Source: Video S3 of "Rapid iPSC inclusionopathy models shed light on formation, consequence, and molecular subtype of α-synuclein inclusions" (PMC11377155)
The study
The authors turn human iPSCs into cortical neurons with NGN2, make them express aggregation-prone α-synuclein, sometimes add preformed α-synuclein fibrils as seeds, and follow the inclusions and the neurons carrying them.

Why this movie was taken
It is part of long-term live imaging of inclusions in single neurons. If the identification is right, the neurons express α-synuclein A53T tagged with sfGFP (mutation-corrected patient background), were seeded with A53T fibrils and were stained with LipidSpot, a neutral lipid dye. Inclusions may lie in the cell body or along neurites. The movie is one unlabelled greyscale panel; the grey signal is probably α-synuclein-sfGFP, but the channel is not stated. No clock or scale bar is printed in the frames shown. The interval for this movie is not given; automated imaging in the study was every 6 h. The field may shift or change during the file.

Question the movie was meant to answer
How do inclusions in individual living neurons behave over time, in position, shape and brightness?

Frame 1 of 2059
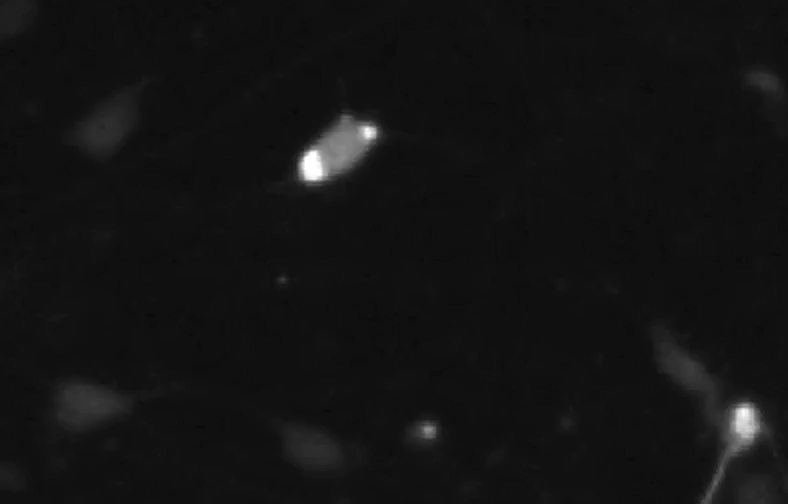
These are human cortical neurons made from iPSCs with NGN2, and the signal is probably α-synuclein-sfGFP carrying the A53T mutation. α-Synuclein is normally a soluble presynaptic protein that binds vesicle membranes reversibly. A53T favours β-sheet assembly, and added fibrils can template the cell's own protein, so a neuron that keeps synthesizing it can feed a growing inclusion while chaperones, autophagy and proteasomes work against it. The movie asks whether such deposits stay put, move, fuse, change shape or dissolve, and what becomes of their host neurons.

At the start, neighbouring neurons are in different states. Several cell bodies hold only dim, even signal, as expected for mostly soluble protein. One neuron already carries two dense accumulations at opposite poles of its soma, the larger beside one end and the smaller at the other, with moderate diffuse signal between them. The nucleus probably fills much of that middle region, leaving cytoplasm for deposits mainly at the poles, where neurites emerge. That neuron's brighter diffuse pool suggests higher expression, which would favour aggregation, though glare from the inclusions may contribute. Elsewhere, a compact, intense body continues into a bright process; it could be an inclusion-filled soma or a shrunken, dying cell. A single image cannot separate these, nor show whether the inclusions came from the seeds.

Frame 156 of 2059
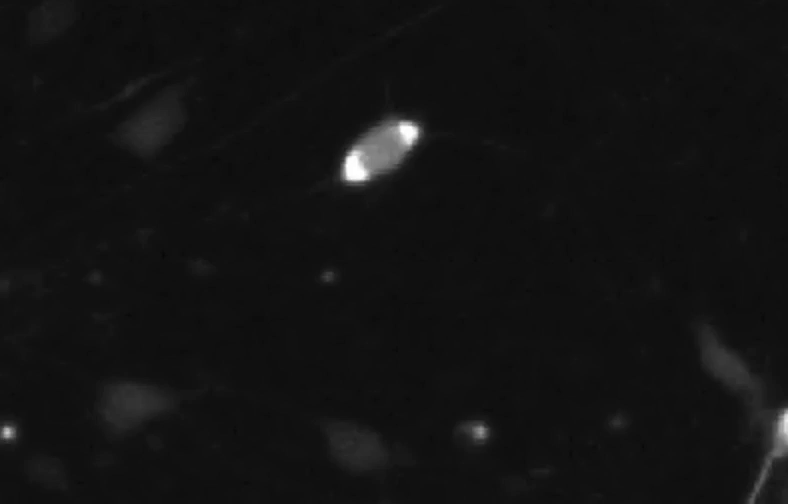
The smaller inclusion in the two-pole neuron is being remodelled and has probably gained material, while the larger one holds its place. The small spot first broadened into a bar across the end of the soma, reaching the base of a second neurite, then gathered into a compact wedge at the pole, clearly larger than at the start. A faint patch already sat at that neurite base, so the bar may be two deposits joining. Recruitment of soluble α-synuclein-sfGFP could add mass, while cytoskeletal transport or crowding by the nucleus packs it into the pole. The opposite deposit stays dense and does not visibly shrink, so wholesale transfer from it is unlikely, though both are near saturation; soma rotation or a focus change could also contribute to the reshaping.

The dim neurons remain diffuse, so aggregation is not spreading visibly among them. The compact bright cell keeps its process, which argues against rapid disintegration. All the cells shift together, so this is field movement, not migration.

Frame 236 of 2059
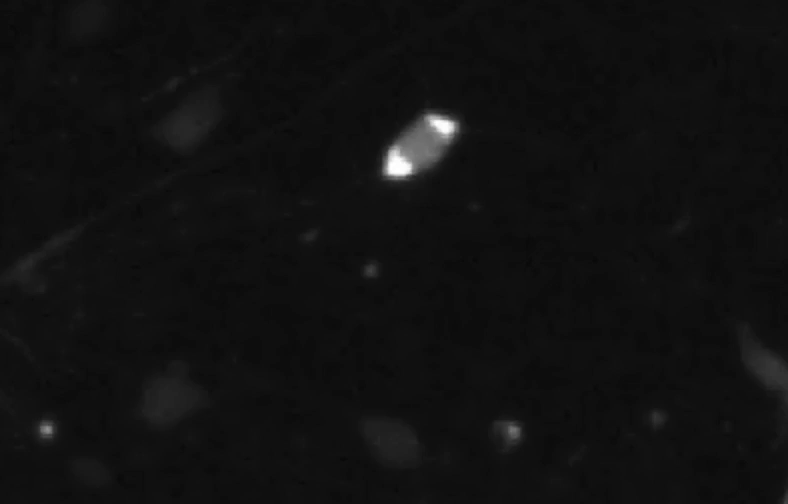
Both inclusions in the two-pole neuron stay anchored at their poles but keep changing shape. The smaller one opens from a compact wedge into a bar across the soma end, then partly gathers again. The larger one spreads inward around a notch, then fills its pole as a triangular cap. They therefore look like deformable collections of aggregated α-synuclein, perhaps several clumps mixed with organelles, pressed between nucleus and membrane and pushed by motors or slight soma rotation. Because the bar form has returned, the earlier suggestion of gained mass is weaker: rearrangement or changing orientation could explain much of it.

The diffuse pool between them looks dimmer, but other somata dim too, so this does not show soluble protein being drawn into the inclusions. Those somata remain inclusion-free.

A neurite crossing nearby brightens, and its thickened stretch appears farther along later, possibly a travelling swelling or process remodelling. The compact bright cell has left view through field drift, so its fate is unknown.

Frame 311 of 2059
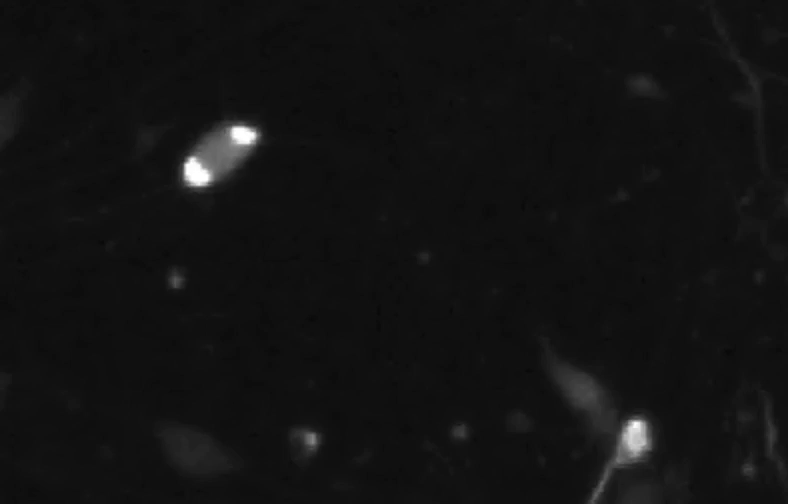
The two-pole neuron keeps reshaping its inclusions without moving them off their poles or clearly enlarging them. The smaller stretches into a bar across the soma end, then gathers into a short block; the larger elongates along one flank, then settles into a rounded cap against the membrane. Such repeated spreading and gathering fits clumps of α-synuclein shifted within crowded cytoplasm better than steady growth, although saturation or slight rotation could hide added or lost material.

A neighbour with no inclusion is failing at the same time. The triangular soma, at first the brightest of the dim cells, grows lumpy and puts out a rounded bulge; it has lost about a third of its signal relative to another dim soma since the start. It then leaves view. Blebbing and leakage of soluble protein would look like this, so visible inclusions are not the only route to trouble here.

The compact bright cell is back beside the elongated dim neuron, almost certainly the one lost from view earlier. Its process is continuous and its dense signal uneven, which weakens the idea of rapid death without proving viability. The adjoining elongated neuron remains diffuse, so proximity alone has not produced visible aggregation there.

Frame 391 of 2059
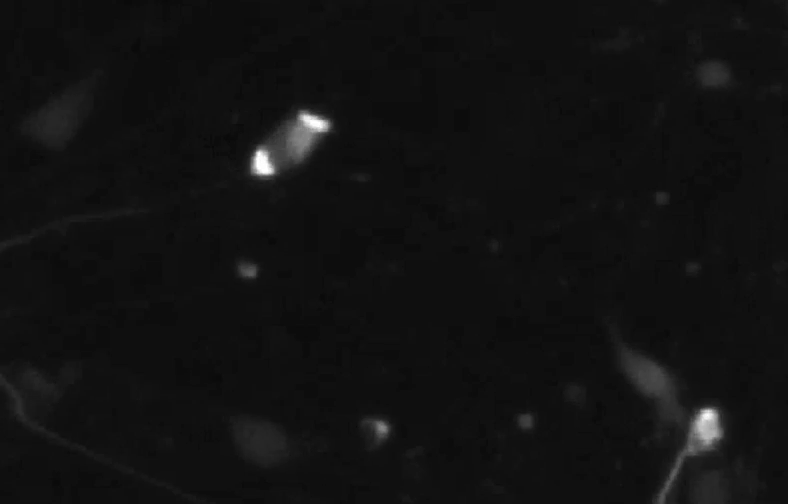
The two-pole neuron's soluble α-synuclein is no longer evenly spread. A dimmer zone has emerged beside the larger inclusion, and a brighter band lies toward the smaller one, faint at first and then distinct. In mouse cortex, freely diffusible α-synuclein-GFP occupies both soma and nucleus [PMC9736441], so the band may contain the nucleus, and the dim zone is more likely a vacuole, a large organelle or thinning cytoplasm. A slight turn of the soma could also have exposed this arrangement.

The smaller inclusion has again flattened into a bar across its pole, while the larger has narrowed into a wedge. Both stay at their poles and intensely bright, so compaction or reorientation is likelier than dissolution.

The triangular dim neuron has come apart. As its site returns to view, only faint, branching patches remain where the soma was, while other dim somata stay whole and diffuse. It probably died or detached without having formed a visible inclusion.

The compact cell keeps its process and mottled load. Two neurites become clearer, one of them beside the broken-up soma, but drift and focus prevent calling this outgrowth.

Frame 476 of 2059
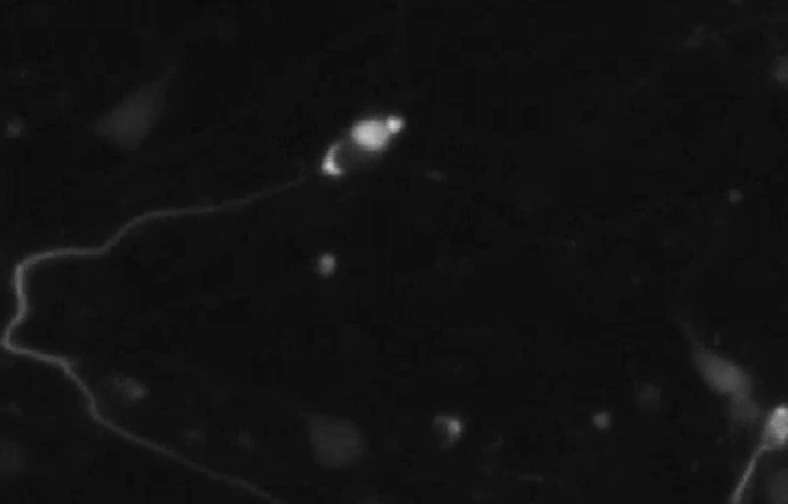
The two-pole neuron has undergone its largest internal rearrangement so far. The broad bright band condenses into a compact, round body, while the smaller inclusion shrinks from a bar to a bud beside it. The larger inclusion thins and dims into a crescent curved around the dark zone. Both inclusions lose intensity while intact dim somata change little, so material is probably leaving them, although rotation could contribute. The round body could be newly concentrated α-synuclein or a compacting nucleus filled with tagged protein; the dark zone would then be a vacuole or emptied cytoplasm. Such condensation may signal stress, but death is not shown.

The compact bright cell also weakens: its signal falls by about a fifth and no longer saturates, while the elongated neuron touching it holds steady. So both heavily loaded cells are losing tagged protein at about the same time. Of the triangular dim neuron only a small fragment is left.

The two neurites noted earlier are one winding process, now traceable almost to the crescent pole, so it is probably the two-pole neuron's axon. Its near-soma stretch brightens along an existing path, roughly doubling while dim somata do not, which suggests protein entering it rather than outgrowth or exposure.

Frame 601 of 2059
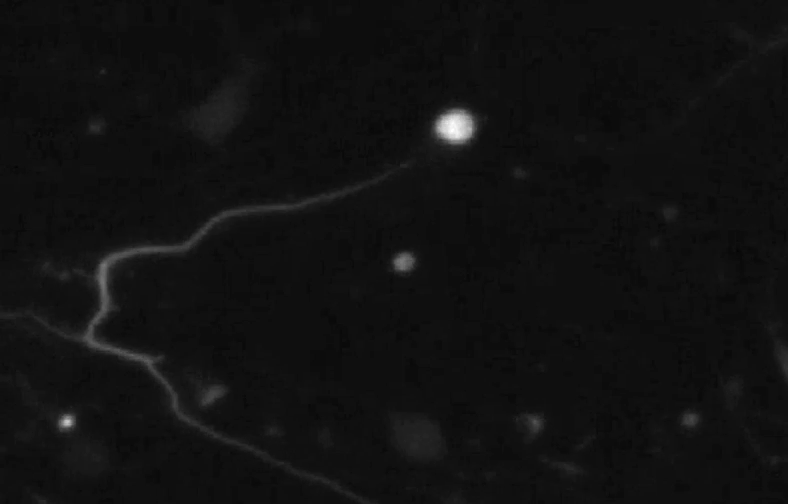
The two-pole neuron loses both polar inclusions, leaving its α-synuclein signal in the round body. The crescent shrinks to a small wedge, then a speck at the axon base, then disappears; the bud at the other pole fades in parallel. Because both dwindle in place instead of sliding inward, gradual disassembly fits better than whole inclusions fusing with the sphere. The earlier preference for reorientation over dissolution now looks wrong.

Transfer into the sphere cannot account for all the lost protein. Judged against the dim somata, the cell's total signal has fallen by at least a third since the deposits began to dim, and the true loss is larger because they were saturated. Degradation or leakage must have removed some. Some may have entered the axon, whose signal doubles over this interval while the dim somata do not brighten. The sphere could be a new inclusion or the cell's condensed nucleus.

A faint haze still fills the gap between sphere and axon base, so the rest of the soma is probably present but nearly empty of tagged protein, as in a failing cell. Yet the axon remains continuous, without beading or fragmentation, so death is not established.

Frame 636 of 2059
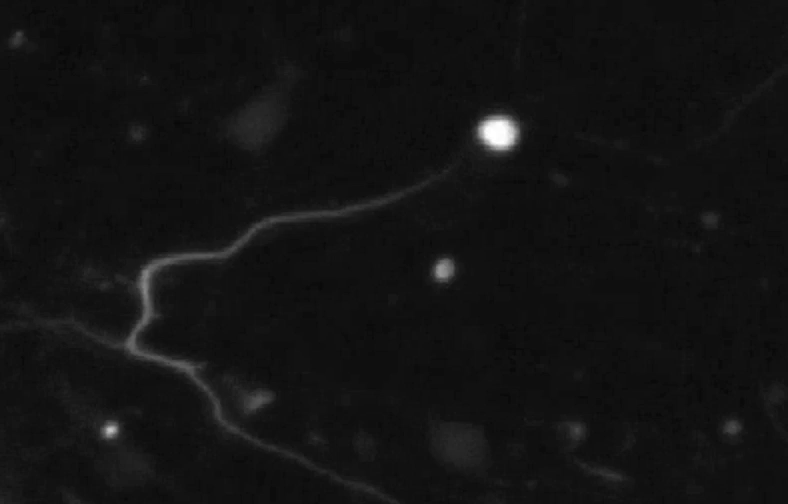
The failing-looking neuron has settled into a new state: its α-synuclein is held in one round body, and neither polar inclusion has re-formed. The sphere brightens toward saturation and keeps about the same diameter, but intact dim somata, the winding process and a smaller round body brighten by about a quarter or more at the same step. The gain is therefore probably focus or exposure, and does not show more protein concentrating. It does make real loss of the deposits more secure, since they stay invisible in the brighter image. A stable diameter suits a condensed nucleus or rounded cell remnant somewhat better than an expanding inclusion, but a nuclear marker would be needed to decide.

The axon still fades out just short of the sphere, in the faint remnant of the soma, yet keeps its winding path without beads or breaks. Axonal degeneration has therefore not visibly followed the change in the soma. The intact dim neighbours remain diffuse. The fragment left by the triangular dim neuron also brightens, so its tagged protein has not simply drained away.

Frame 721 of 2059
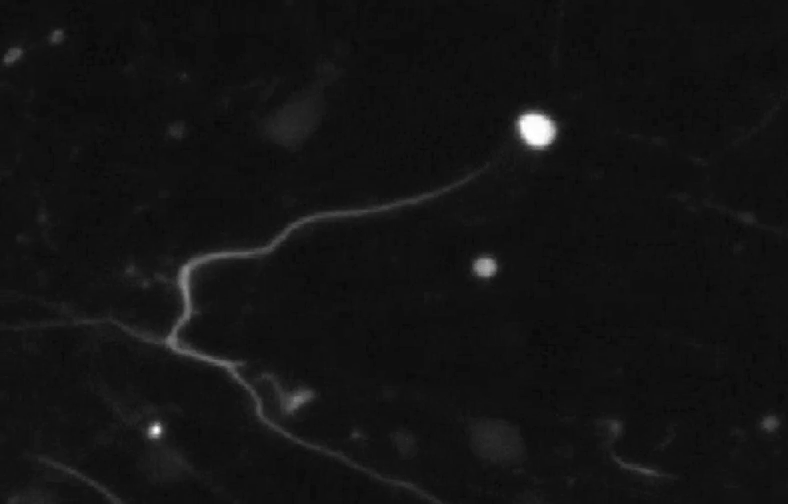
The neuron that lost its polar inclusions remains in its collapsed state, with its α-synuclein confined to one compact body and no new deposit at either former pole. That body's outline changes from round to slightly angular without clear growth, as a condensed nucleus or shrunken cell might if it turned or contracted a little. Its edge and several fine neurites are now sharper, yet the missing deposits stay invisible, which further supports real loss over defocus.

The dim neuron that broke up earlier is now gathering its signal instead of fading away. Its remnant brightens by about half at its peak, while an intact dim soma dims slightly, and takes a bent shape with a faint arm. An inclusion-free cell may thus also end as a small α-synuclein-rich body, either because the remnant contracts or because its protein aggregates.

The axon keeps its winding course and continuous signal, still fading out just before the body. Axons can outlast a failing soma for some time in other neurons, so its integrity does not show that this cell is healthy.

A point-like deposit beside one dim soma stays compact. It could be a small inclusion at that cell's edge or extracellular debris.

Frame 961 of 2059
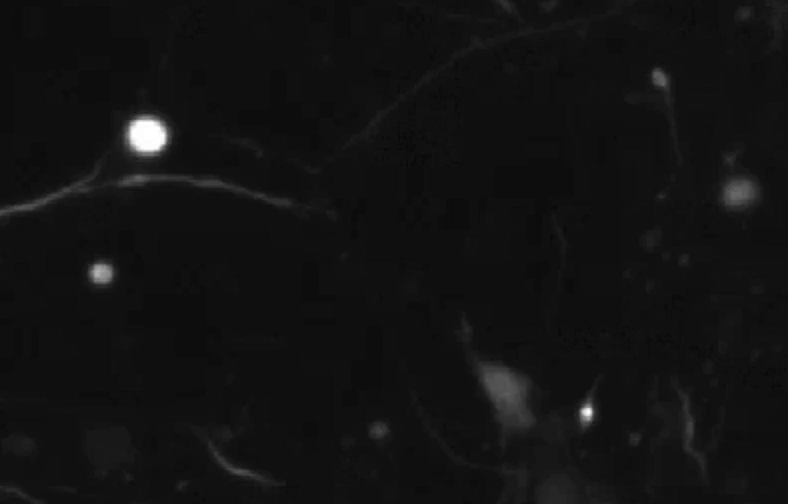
A process carrying tagged α-synuclein slides in toward the collapsed neuron from its far side. It first shows as a faint distant stretch. From image to image its leading end moves beneath the body and meets the winding axon, while its trailing end draws inward by at least the length of the original soma. Both ends move the same way, so the labelled stretch is being displaced inward and is not growing outward; a neurite losing its distal hold, or contents moving in a thin tube, would do this. A side branch remains where the old crescent pole stood, with faint haze between it and the body, as the original axon root would look.

Another dim neuron empties. Its soma loses more than half its contrast while a more distant dim soma holds steady, and no inclusion appears. Leakage or clearance is likelier than defocus, because nearby fine neurites stay sharp.

A field shift returns the elongated neuron, recognizable by its tapering process and the dim cell below. It is rounder and still diffuse. The compact bright cell that touched it is gone, with its stout process. A small intense deposit on a thin process lies nearby; it could be that cell's remnant or a separate neuritic inclusion.

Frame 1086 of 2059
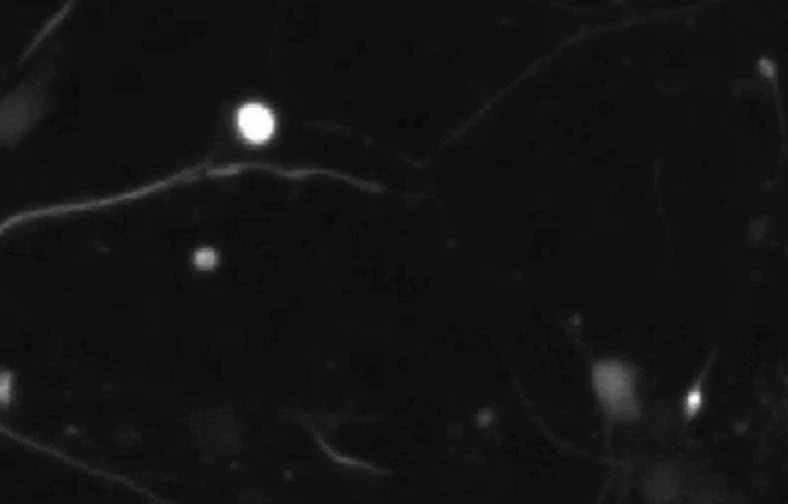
The collapsed neuron keeps its α-synuclein in one compact body, which turns slightly oval without clear growth. With no renewed polar deposits, it still behaves more like a condensed nucleus or shrunken cell than an inclusion recruiting protein.

The process beside it is now nearly settled: its far end has drawn back a little more. A thickened stretch slides toward the fork with the faint side branch, while the fork shifts the other way and the branch dims. Cultured axons zipper together when adhesion outweighs tension [PMC5478281], so two neurites may be joining here. The swelling could be transported cargo or membrane gathered under tension, but its modest displacement does not show a travelling inclusion.

The elongated neuron, now without its compact neighbour, becomes blockier. The stem of its tapering process fades, leaving an isolated spot. Neurite thinning or retraction is possible, as is tilting out of focus; its soma stays diffuse. The small intense deposit nearby stays bright on its thin process without visible dispersal, as either a stable inclusion or the compact remnant of a lost cell would. The other fading dim soma is now barely distinguishable from background.

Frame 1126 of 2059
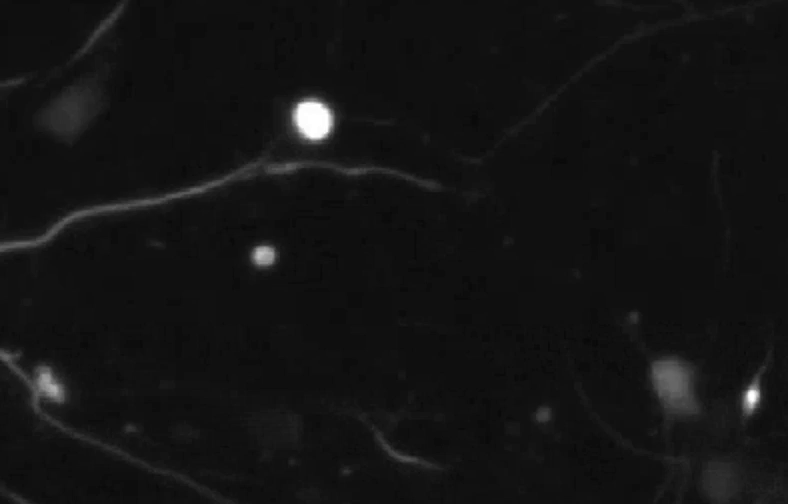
The neurons barely change over this interval. The whole field shifts together, so this is stage or field movement rather than migration. The collapsed neuron keeps its α-synuclein in one saturated, slightly oval body, with no polar deposits. The neighbouring process also holds still: its fork, thickened stretch and far end keep their positions relative to that body. The rearrangement I likened to zippering has therefore paused, and the swelling now looks more like a stationary varicosity or overlap of neurites than cargo in transit. The small intense deposit stays bright and fixed on its thin process.

The shift brings back the remnant of the triangular dim neuron, at its old place against a process that bends sharply beside it. It has changed since last seen, from a bent, two-armed fragment to a brighter, lumpy body with several lobes. A cell remnant that contracts and rounds up, or one whose protein is aggregating, would look like this. The process continues past it unbroken and was already present when the soma was breaking up, so the two need not belong to the same neuron. Of the dim somata first followed, the one beside the passing neurite is back in view, intact and diffuse.

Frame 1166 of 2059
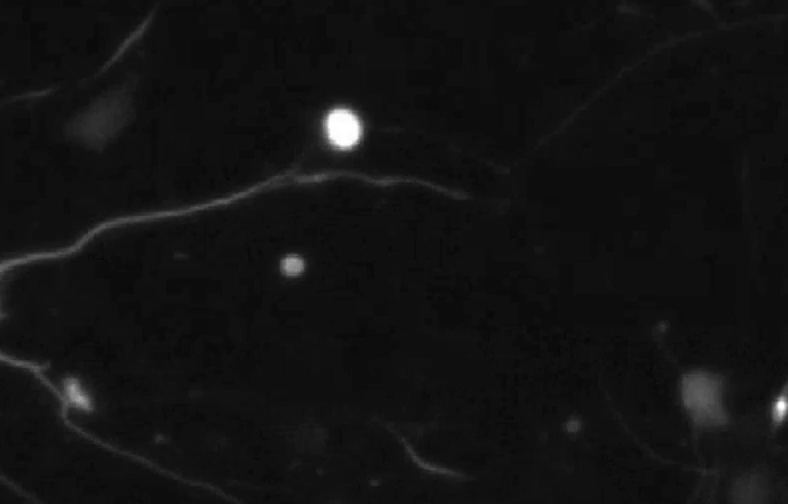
The neurons are still essentially static, and the new information concerns how their processes connect. The field shift exposes more of the winding process, which turns sharply back in a hairpin-like bend toward the process beside the lobed remnant. The two may be one looping neurite, although their join lies at the field edge. If so, a neurite passes the collapsed cell on its way elsewhere. The collapsed cell's own axon may still run in this bundle, because the faint side branch ends at its old crescent pole, so the winding path alone cannot report on that cell's survival.

Beside the collapsed neuron, the fork, thickened stretch and far end keep their positions, supporting a fixed varicosity or neurite overlap over moving cargo. The body stays saturated and slightly oval, with no polar deposits.

The lobed remnant looks smoother and dimmer, but the surviving dim soma, fine neurites and the smaller round body also dim, so focus or bleaching is likelier than α-synuclein dispersal. The small intense deposit stays compact as it reaches the field edge.

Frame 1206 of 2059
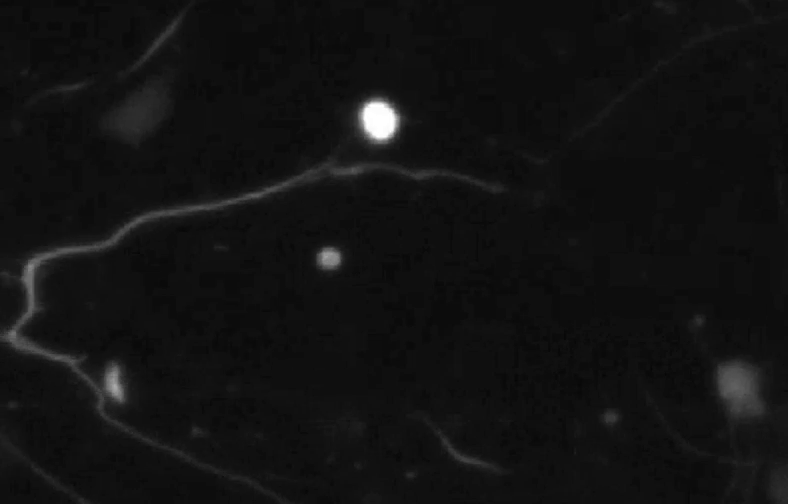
The process beside the collapsed neuron now shows its connection: its signal runs without a gap through two sharp turns and on past the lobed remnant. This supports one looping neurite, or a fasciculated bundle, that passes the collapsed cell rather than ending there. Short, faint offshoots at the bends suggest branches or contacts that hold it under tension, which could explain why the path is angular. Its fork, thickened stretch and far end stay fixed relative to the collapsed body, so I see no outgrowth or retraction.

The lobed remnant does change, from a tilted, lumpy form to a narrower, more upright one, while the neighbouring neurite keeps its kink. It is probably turning or rearranging its packed α-synuclein independently of that neurite, as a loosely attached remnant of a dead or dying cell would, though focus could contribute. The collapsed body stays saturated, without polar deposits. The small intense deposit has left view through field drift.

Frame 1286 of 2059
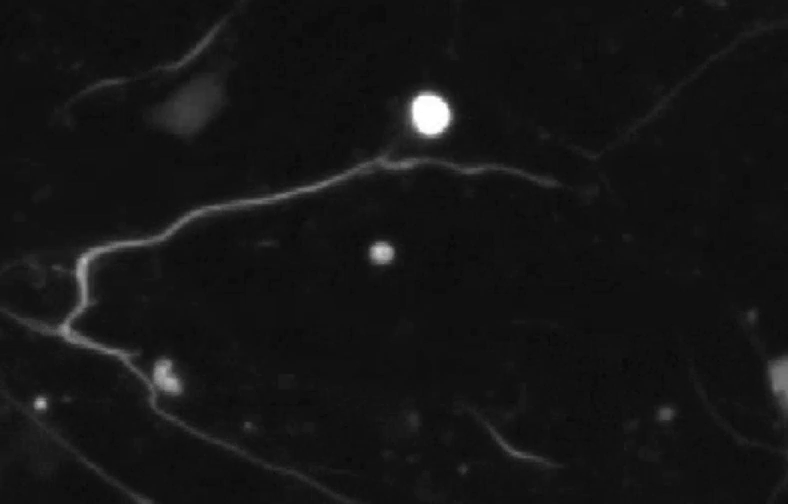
The neurites hold their arrangement while the lobed remnant keeps rearranging its bright load. Once narrow and upright, it opens into two or three lobes around a dark notch, yet stays at the same spot beside the kinked neurite. A loosely attached cell remnant that slowly turns or deforms could do this without travelling; a few touching inclusions shifting against one another remain possible.

The field shift reveals another process meeting the sharp bend from outside, so my earlier reading of one looping neurite is less secure: the bend is a crossing, branch or adhesion point where at least three processes converge. Tension from several arms would also explain its angular shape.

The collapsed body becomes rounder and looks wider without regaining polar deposits, but the surviving dim soma, many neurites and the smaller round body brighten together, so better focus or exposure is likelier than growth or new α-synuclein. The adjacent fork and thickened stretch stay fixed. The point-like deposit followed since early in the movie returns at its old place, now with a neurite running beside it, while the dim soma next to it is only a faint patch. It has outlasted most of that cell's diffuse signal.

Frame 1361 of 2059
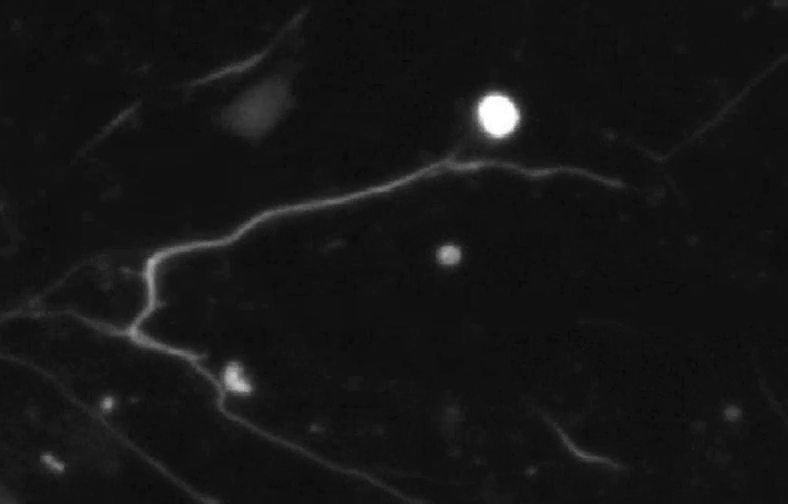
The neurite running past the surviving dim soma has reorganized, the clearest change here. It was continuous, with a curved far end. It now shows a gap beyond the soma, followed by a straight segment reaching farther out than the old end. The change appears between the last two separate images, so its speed is unknown. Its straightness suggests tension, so the far part may have pulled ahead, leaving a connection too thin to see, or detached and slid outward. Brightening of an existing distal stretch while the middle dims is also possible, so neither growth nor severing is established. The soma stays diffuse.

The collapsed neuron keeps its saturated body, again slightly oval, without polar deposits or clear growth; the adjacent fork holds still. A fine side arm above the sharp bend now appears to meet the outer process at a second fork, supporting a mesh of neurites under mutual tension. The lobed remnant briefly closes its notch, then reopens into an L-shape in place, fitting slow deformation or turning. The point-like deposit stays fixed beside its neurite.

